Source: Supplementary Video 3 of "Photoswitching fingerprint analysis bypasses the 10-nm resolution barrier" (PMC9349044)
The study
The authors use DNA origami carrying fluorophores or docking strands at defined spacings (18, 9, 6 or 3 nm, plus a reference with a single site) to study single-molecule imaging at very short distances, comparing dSTORM with DNA-PAINT.

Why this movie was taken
It is one of five DNA-PAINT movies, one per origami design. No cells are present: origami with four docking strands 9 nm apart are immobilised on a coverslip by biotin-avidin-type binding. Imager strands carrying the dye Cy3B (5 nM in solution) bind the docking strands transiently; bright spots report Cy3B fluorescence. Single greyscale panel, total internal reflection illumination at 561 nm, 100 ms per frame. The recording is described as 30 min (18,000 frames); the file has 6,000 frames. No clock is printed. Scale bar 2 µm.

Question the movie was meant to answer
How do the fluorescent spots behave over the recording when the docking strands are 9 nm apart, for comparison with the other designs?

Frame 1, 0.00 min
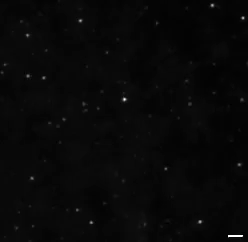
Each DNA origami here is a folded nanoscale platform, tethered to the glass by biotin-avidin-type binding and carrying four single-stranded docking sites 9 nm apart. Cy3B imager strands diffuse through the solution, base-pair with a docking site, fluoresce while held in the thin illuminated layer, then melt off and are replaced by fresh strands. In DNA-PAINT generally, binding frequency follows imager concentration and the number of open sites, while duplex stability sets how long each flash lasts. Four sites this close fall within one diffraction-limited spot, so only separating their flashes in time can resolve them. In dSTORM, dyes this close can exchange energy and alter each other's blinking. The movie asks how spots behave when dyes visit transiently, usually one at a time.

At the start, imagers occupy a sparse set of sites: about a dozen clear spots and many fainter ones lie well separated on a dark field. Unoccupied origami are invisible, so the spots undercount the platforms. The faint spots are probably strands bound for only part of the exposure, or unevenly lit or out of focus; the brightest, near the centre, could be two imagers on one origami or a small aggregate. A single frame cannot yet show turnover.

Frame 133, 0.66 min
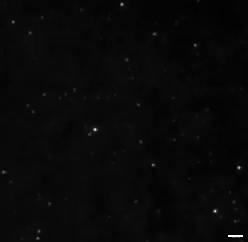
Imager strands have exchanged almost completely: the origami lit at the start are now mostly dark, while strands glow on others. Sampled moments a few seconds apart show largely different constellations that no common shift would align, so binding and loss of signal, not stage drift, explain the change. The brightest spot, near the centre, is gone by the next sampled moment, which argues against the persistent aggregate I suggested.

Binding probably lasts less than these few-second gaps, if the time labels hold; dissociation and bleaching of a bound dye would look alike here. The number of bright spots dips midway and recovers without a clear trend, as expected when the solution keeps supplying fresh Cy3B.

At typical DNA-PAINT association rates, near 10⁶ per molar per second, 5 nM imager would visit a four-site origami roughly once every 50 s. That fits the scarcity of obvious repeats and would make simultaneous binding 9 nm apart rare, but these frames cannot separate the four sites.

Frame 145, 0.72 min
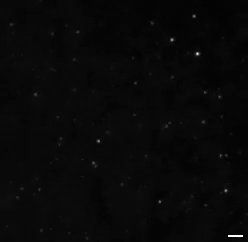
The imagers have turned over again: nearly every strand bound at 0.66 min has left or gone dark, and a similar sparse number now glow elsewhere. The strongly lit origami near the centre and toward the lower right are dark, while others in the upper right have lit up. The replacement is already complete by 0.68 min, but the pattern then stays identical to 0.72 min. That stillness probably reflects repeated movie frames rather than stable binding, so the swap cannot be timed exactly.

One dim spot left of centre appears at the same place at both moments, so either its strand stayed bound or a new one visited the same origami. A few lit neighbours lie roughly half a micrometre apart, far beyond 9 nm, so they are most likely separate platforms. The steady supply with little overlap still fits brief, independent binding, with no sign yet that docking sites are being lost.

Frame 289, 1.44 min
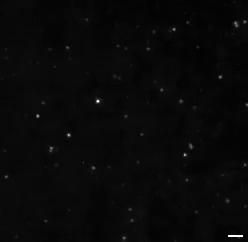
Imager strands keep sampling fresh origami, and the exchange looks random and steady. Each sampled moment, about 7 s apart if the labels hold, shows an almost entirely new set of lit platforms, and the brightest ones at 0.96, 1.08 and 1.44 min are each missing from the neighbouring samples. Fewer strands are bound at 1.08 min, but many are again at 1.32 and 1.44 min. That looks like chance fluctuation in independent binding, with no net loss of docking sites so far; a bleached Cy3B leaves with its strand, and the solution supplies another.

At 1.44 min several spots are paired or elongated, notably near the upper right edge and right of centre. Sites 9 nm apart cannot stretch a spot visibly, so these are probably neighbouring origami lit together. Because nearly every visit falls on a new place, the platforms lit at one moment must be a small minority of those on the glass. How many stay dark cannot be counted until enough places have been visited twice.

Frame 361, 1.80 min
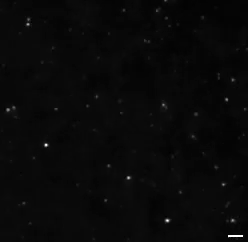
The imager strands are still exchanging without any visible memory of where they bound before, and nothing here suggests that docking sites are being lost. Moments are now only about 3.6 s apart, half the previous spacing, yet almost every lit origami is replaced at each step. Binding therefore probably ends well within 3.6 s, if the labels hold. If these were successive 100 ms exposures, binding would have to be shorter than 0.1 s, so a subsampled recording seems more likely.

Several bright origami near the centre at 1.62 min are dark by 1.68 min, and the paired spots at 1.44 min are gone by 1.50 min, so they were not lasting aggregates. New close pairs appear at 1.80 min near the upper left and left edge, roughly 0.7 µm apart, which again fits neighbouring platforms lit by chance. The bound number fluctuates without a trend, as expected from a constant imager pool. Whether adjacent 9 nm sites influence each other remains untested by these frames.

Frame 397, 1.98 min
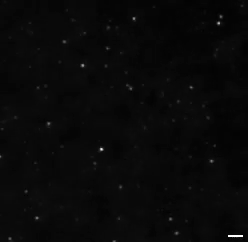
The imager strands have swapped origami almost completely at every distinct moment, and none stays bound across the whole interval. Between 1.80 and 1.83 min, however, one spot low and right of centre stays in place within about 0.03 µm and roughly doubles in brightness, then is dark at 1.86–1.89 min. Chance would rarely match so closely, so this strand was probably caught twice, or its origami was rebound at once. The brightest strand left of centre at 1.80 min instead reappears about 0.5 µm away while others do not shift with it, so that is most likely a new visit to a neighbouring platform. A few bindings may therefore last about 3 s, while most end sooner, if the labels hold.

A bright pair about 0.3 µm apart at 1.89 min is dark by 1.95 min, and new pairs glow at 1.98 min near the centre and upper right, again consistent with chance neighbours. Bright visits occur in many parts of the field, which weakens uneven lighting as the main reason for the faint spots. Partial-exposure binding remains plausible, implying many visits not much longer than 100 ms. The pool still shows no depletion.

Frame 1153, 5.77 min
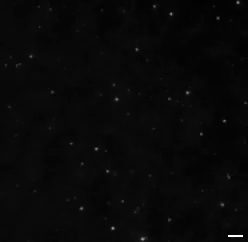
Imager binding is still at what looks like a steady state: Cy3B strands at 5.77 min light about as many origami as at 1.98 min, on almost entirely different platforms. Over the whole interval about 40 sites are clearly lit at a time, the same as in the first two minutes, and the number scatters only as independent, random visits would. Light-generated reactive oxygen can destroy docking strands in DNA-PAINT, with localizations then thinning over time (PMC6321339), but no such loss is visible yet.

One platform low and right of centre lights within about 0.2 µm of the same place at 1.98 and 5.77 min, but not between. With this many spots a match that loose is easily a near neighbour, so it is weak evidence of a revisit.

At 2.62 min several strands glow within about 1 µm low in the field, and all are dark by 3.25 min, suggesting crowded origami or a small aggregate visited transiently, rather than a permanent emitter.

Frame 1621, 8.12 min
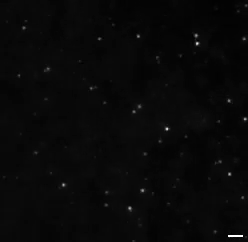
Imager binding stays at steady turnover past eight minutes, with no clear sign that docking strands are wearing out. At samples about 23 s apart, if the labels hold, Cy3B strands light largely new sets of origami. Fewer are clearly lit at 6.16 min and many at 8.12 min, but the counts between vary without a trend, as chance binding from a constant pool would give. Averaged over the interval, about 38 sites are lit, against about 40 before, a difference still within the uncertainty.

A few origami outshine the rest: one near the right edge at 6.16 min, one in the upper left at 6.55 min and two there at 7.73 min, each dark by the next sample. Most are probably strands bound for the whole exposure. Some could carry two imagers at once, but since each platform is lit only rarely, such double visits should be uncommon.

The field itself has moved by less than about 0.1 µm since the start, so drift does not explain the turnover: the changing pattern is exchange among fixed platforms.

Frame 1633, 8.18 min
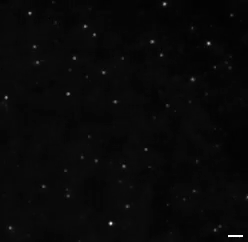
The Cy3B imagers have completed another round of exchange: almost every strand bound at 8.12 min has left or gone dark, and about as many now glow on other origami. The swap is complete by 8.15 min and the pattern then holds to 8.18 min, probably a repeated movie frame, so this stillness is no evidence for longer binding. The brightest visits, including the pair about 1 µm apart in the upper right, are among those that ended.

The nearest match among bright visits is low on the right, where a strand glows about 0.25 µm from one lit at 8.12 min. Other spots do not shift with it, so it is probably a visit to a neighbouring platform. With nearly 50 lit sites per moment in a field of about 1,200 µm², chance alone gives one or two pairs within 0.5 µm. The few near matches therefore need no memory of earlier binding. Both moments are fuller than the recent average of about 38 lit sites, and about 20 strong visits is the most seen so far. Two lucky moments cannot show whether docking sites are being lost slowly.

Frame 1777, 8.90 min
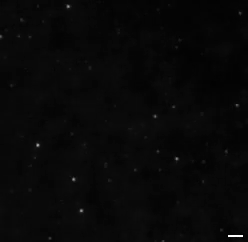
Imager exchange continues unchanged, but this interval ends in a sparse phase: about 15–20 origami glowed strongly at 8.18 min, only a few at 8.78 min and roughly half a dozen at 8.90 min. The faint visits persist, so the shortage is mainly of bright ones, probably strands that stayed bound for a whole exposure. Samples at 8.30–8.66 min still held several very bright visits, and earlier lows recovered, so I read this as chance variation, perhaps with slight defocus, rather than loss of docking strands. Later recovery would support that; a continuing fall would not.

At labelled gaps of about 7 s, no bright strand clearly persists. Two bright visits toward the right at 8.54 min seem to move sideways by 8.66 min, but by about 0.9 and 1.4 µm, so neighbouring platforms are likelier than drift. Three origami lit in a row about 1 µm apart on the left at 8.66 min are dark by the next sample, again consistent with independent, transient binding.

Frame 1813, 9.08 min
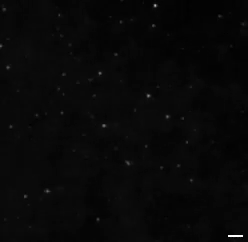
Imager binding has partly rebounded from the sparse phase. Roughly eight to ten origami now glow clearly and some thirty more faintly, although strong visits are still fewer than the 15–20 counted at 8.18 min. This supports the chance-fluctuation reading for the dip itself: docking strands destroyed at once would not regain binding. It says little about slow loss, which such fluctuations would hide. Two Cy3B visits in the upper right at 8.96 min are among the brightest here, and sharp, so general defocus is unlikely to explain the shortage of bright spots. Both are dark by 9.02 min, about 3.6 s later if the labels hold, again fitting brief binding.

Strong visits stay near eight from 8.90 min on, while the fainter ones recover. By 9.05 min a new set of origami has lit up, mostly toward the left and centre, and the same pattern at 9.08 min is probably a repeated movie frame. Two spots, below the centre and at lower left, are elongated, probably by neighbouring origami lit together, since their 9 nm sites remain unresolved.

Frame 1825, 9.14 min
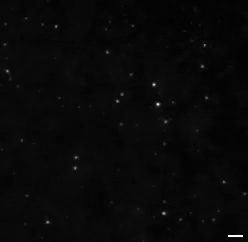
Imager binding has now recovered from the sparse phase: about 15 origami glow clearly, close to the count at 8.18 min, with perhaps thirty fainter. The sparse moment was therefore not a sudden loss of docking strands. Strong visits have averaged about 11 to 12 per moment since the start, so independent binding should vary by about ±3 to 4, and the observed scatter is about that size; the low of three was unusual but needs no special cause. Scatter this large also means one full moment cannot reveal, or exclude, a slow decline.

Almost every Cy3B strand lit at 9.08 min has left or gone dark by 9.10 min. The identical pattern at 9.14 min is probably a repeated movie frame. Both elongated spots vanished, so neither was a persistent aggregate. The nearest bright successors, right of centre and at the left edge, lie about 0.5–0.7 µm from earlier visits, without a shift shared across the field, so neighbouring platforms are the likelier source. The two brightest strands now sit near the centre, about 2.9 µm apart, clearly on separate origami.

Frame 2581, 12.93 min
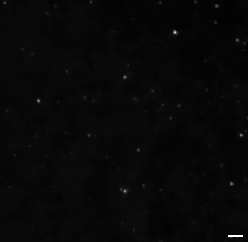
The Cy3B imagers keep exchanging among origami, but binding is now becoming rarer. Single moments still scatter widely: about 15 platforms glowed clearly at 9.14 min, only a few at 9.77 min and roughly six to fourteen in the later samples. Averaged over the whole interval, however, about 34 sites are lit, against about 38 to 40 in the first nine minutes, and strong visits average just under ten instead of 11 to 12. The shortfall is several times the uncertainty of the means, so it is a modest real decline beneath the chance fluctuation.

The visits that remain are as bright and as sharp as before, and faint and strong ones thin out together. Weaker illumination, defocus or shorter binding should have dimmed the spots, so fewer binding events are the likelier change. In DNA-PAINT elsewhere, reactive oxygen made by the bound dye inactivates docking strands and localizations thin in this way (PMC6321339). A falling imager supply could look alike here, since the frames show visits but not unoccupied sites.

A pair about 0.5 µm apart low in the field is again probably neighbouring platforms, and no emitter persists.

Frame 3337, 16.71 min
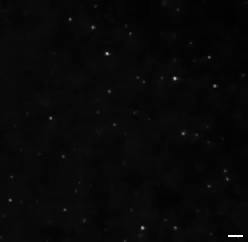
The Cy3B imagers are still turning over, and the slow decline continues beneath the fluctuations. At 16.71 min roughly 12 to 15 origami glow clearly, with perhaps thirty fainter, a full moment much like early ones. It is not typical: over the whole interval about 30 sites are lit on average, against about 34 in the previous one and about 40 at the start. Strong visits average about nine. The count rose to a dozen or more at 13.56 min, then moved mostly between six and twelve before climbing again at the end. Random visits alone produce swings of this size, so a rich moment does not mean that lost docking sites have recovered.

The brightest visits are about as intense and sharp as those at 12.93 min, as expected when solution keeps replacing bleached dyes. The loss therefore lies in how often imagers bind, not in how brightly they glow. Damaged docking strands would do this; fewer imagers in solution remain possible.

None clearly persists between samples, including four strands lit within about 4 µm low in the field at 14.19 min. Neighbours 1 µm apart toward the right are separate platforms; the 9 nm sites remain unresolved.

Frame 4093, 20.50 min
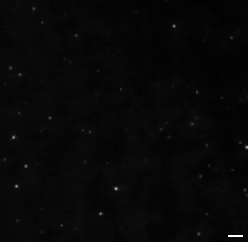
The Cy3B imagers keep exchanging across the docking sites, while binding goes on thinning slowly. Strong visits fell from roughly 12 to 15 origami at 16.71 min to only a handful at 18.61 min, then recovered to about seven to ten at 19.87 and 20.50 min. Those swings are chance, but the average over the interval is about 28 lit sites, against 30 in the previous one and 40 at the start.

The strongest visit, at 17.98 min below the centre, glowed about 1 µm from a dimmer neighbour. Both were dark by 18.61 min, and similarly intense strands lit other platforms at 19.24 min, so the bound dyes have not dimmed.

One origami left of centre glows within about 0.1 µm of the same place at 16.71 and 20.50 min but not between. Spots had also appeared there near 11.3 and 14.2 min, several times more visits than a random place of that size receives, and the field has drifted by no more than about 0.15 µm. It was therefore probably one platform visited repeatedly, with at least one docking strand still working. Nothing yet shows whether its 9 nm sites affect one another.

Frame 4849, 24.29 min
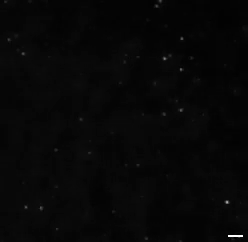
The Cy3B imagers continue their transient exchange at 24.29 min, now at a clearly lower level than early on. In the samples strong visits vary from roughly five to ten; at 23.03 min several strands are bound but few are very bright. Over the whole interval about 26 sites are lit on average, against 28 in the previous one and 40 in the first minutes, and strong visits average about eight. Chance explains the moment-to-moment scatter, and occasional moments still reach 16 strong visits, but chance does not explain this steadily falling average. Surviving visits are still intense and sharp, as at 21.13, 22.39 and 23.66 min, which argues against dimmer dyes or lasting defocus and points to fewer bindings, probably through lost docking strands.

The lit platforms are unevenly spread: many cluster in the upper right at 24.29 min, while the region left of centre holds only dim visits. That region bound bright strands in earlier samples, so its origami are probably just momentarily unoccupied. Two close pairs at the top and upper right, about 0.75–0.8 µm apart, are again separate platforms. No emitter clearly persists across these roughly 38 s gaps.

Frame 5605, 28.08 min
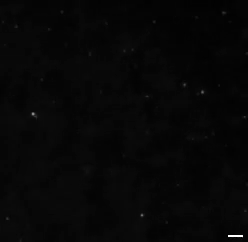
The Cy3B imagers are still exchanging at 28.08 min, but the interval ends in another sparse phase: only a few origami glow clearly and about a dozen to twenty more faintly. The path there is uneven. Strong visits fell to two or three at 26.18 min, rebounded to about ten at 26.81 min, then dropped again. The lower right shows this best: several strands bound there at 26.81 min, yet it is almost dark at 28.08 min. Working docking strands were therefore present just over a minute earlier, so momentary vacancy is likelier than sudden damage.

These lows now sit on a reduced baseline. About 23 sites are lit on average over the interval, against 26 in the previous one and 40 at the start, and strong visits average between six and seven. The brightest visits stay intense and sharp, so bound Cy3B has not obviously dimmed; imagers simply bind less often, probably because some docking strands no longer accept them.

The elongated spot at left is probably two neighbouring platforms about 0.5 µm apart, too far for the 9 nm sites. No emitter clearly persists across these roughly 38 s gaps, so nearly half an hour in, binding still looks transient and independent.

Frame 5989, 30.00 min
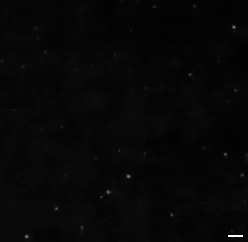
The Cy3B imagers end the recording still exchanging freely, but at little more than half the early rate of binding. Strong visits rose from a few origami at 28.08 min to about a dozen at 28.40 min, about 19 s later if the labels hold, then varied between about six and ten before reaching about six at 30.00 min, with fourteen or so fainter. That rebound shows that many docking strands still work, yet it is only scatter around a low average: about 22 sites lit and six strong visits, against about 40 and 12 in the first minutes. The brightest visits at 28.40 min are as sharp and intense as before, as expected when solution replaces bleached dyes.

No strand clearly persists between samples. Two strands about 0.4 µm apart at 29.04 min, with a third nearby, are dark by 29.36 min, so they were probably neighbouring platforms.

Over the whole recording, origami with 9 nm spacing therefore show sparse, transient, renewed binding that falls gradually by a little over 40%. Loss of docking strands to light-generated damage is the likeliest cause, though fewer imagers in solution cannot be excluded. Whether adjacent sites interact cannot be judged without per-origami kinetics.

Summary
Cy3B imager strands diffuse from solution, base-pair briefly with docking strands on immobilised DNA origami, glow while held near the glass, then leave or bleach and are replaced. Moments a few seconds apart show almost entirely different sets of lit platforms; fewer than 1% of visits recur at the same place one distinct moment (about 3 s, if the labels hold) later, so nearly all bindings end sooner. No permanent emitter appears, and the field drifts by no more than about 0.15 µm.

Single moments fluctuate strongly: about 20 strong visits at 8.18 min, three at 8.78 min, about 15 at 9.14 min, two or three at 26.18 min, about a dozen at 28.40 min. This scatter is what independent random visits give. Beneath it the average falls steadily, from about 40 lit sites in the first five minutes to 32 at 10–15 min and 22 in the last five, with strong visits falling from nearly 12 to under 7. Spot brightness and sharpness do not change, so imagers bind less often but glow as before.

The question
With 9 nm spacing, fluorescent spots appear and vanish throughout as imagers exchange, and about 40% fewer are lit at the end than at the start. The closely spaced samples at 1.44–1.80 min show the turnover best; averages over minutes show the decline. The reference movie with a single docking strand falls by about a third, and the 18 nm and 3 nm movies by about 40%. A gradual decline is therefore not peculiar to 9 nm spacing. The movie answers the question partly: uncertain playback sampling prevents measurement of dwell or dark times, and four sites 9 nm apart merge into one spot, so interaction between neighbouring sites cannot be judged. That needs per-platform kinetics and known origami densities.

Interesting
The decline with unchanged brightness suggests that docking strands are inactivated. In other DNA-PAINT work dye-generated reactive oxygen did this, while the imager pool stayed constant and unlit areas were spared (PMC6321339). Confidence is moderate, because the background also dims by about a fifth and a shrinking imager supply could contribute. Moving to an unlit area at the end, or adding an oxygen scavenger, would separate them.

Revisits to the same place are far rarer than a few thousand platforms would give: about one-twentieth of the number expected for 2,000. Either origami are much more numerous and individually seldom lit, or some spots are imagers sticking elsewhere on the glass. Confidence is low to moderate; an origami-free control and summed localizations from the raw frames would test it.

One place left of centre lit up near 11.3, 14.2, 16.7, 20.5 and 29.4 min, within about 0.15 µm each time, more often than a random place. It is probably one platform that stayed functional for at least 18 min. Confidence is low to moderate; drift-corrected binding traces for every platform would show how many sites survive.

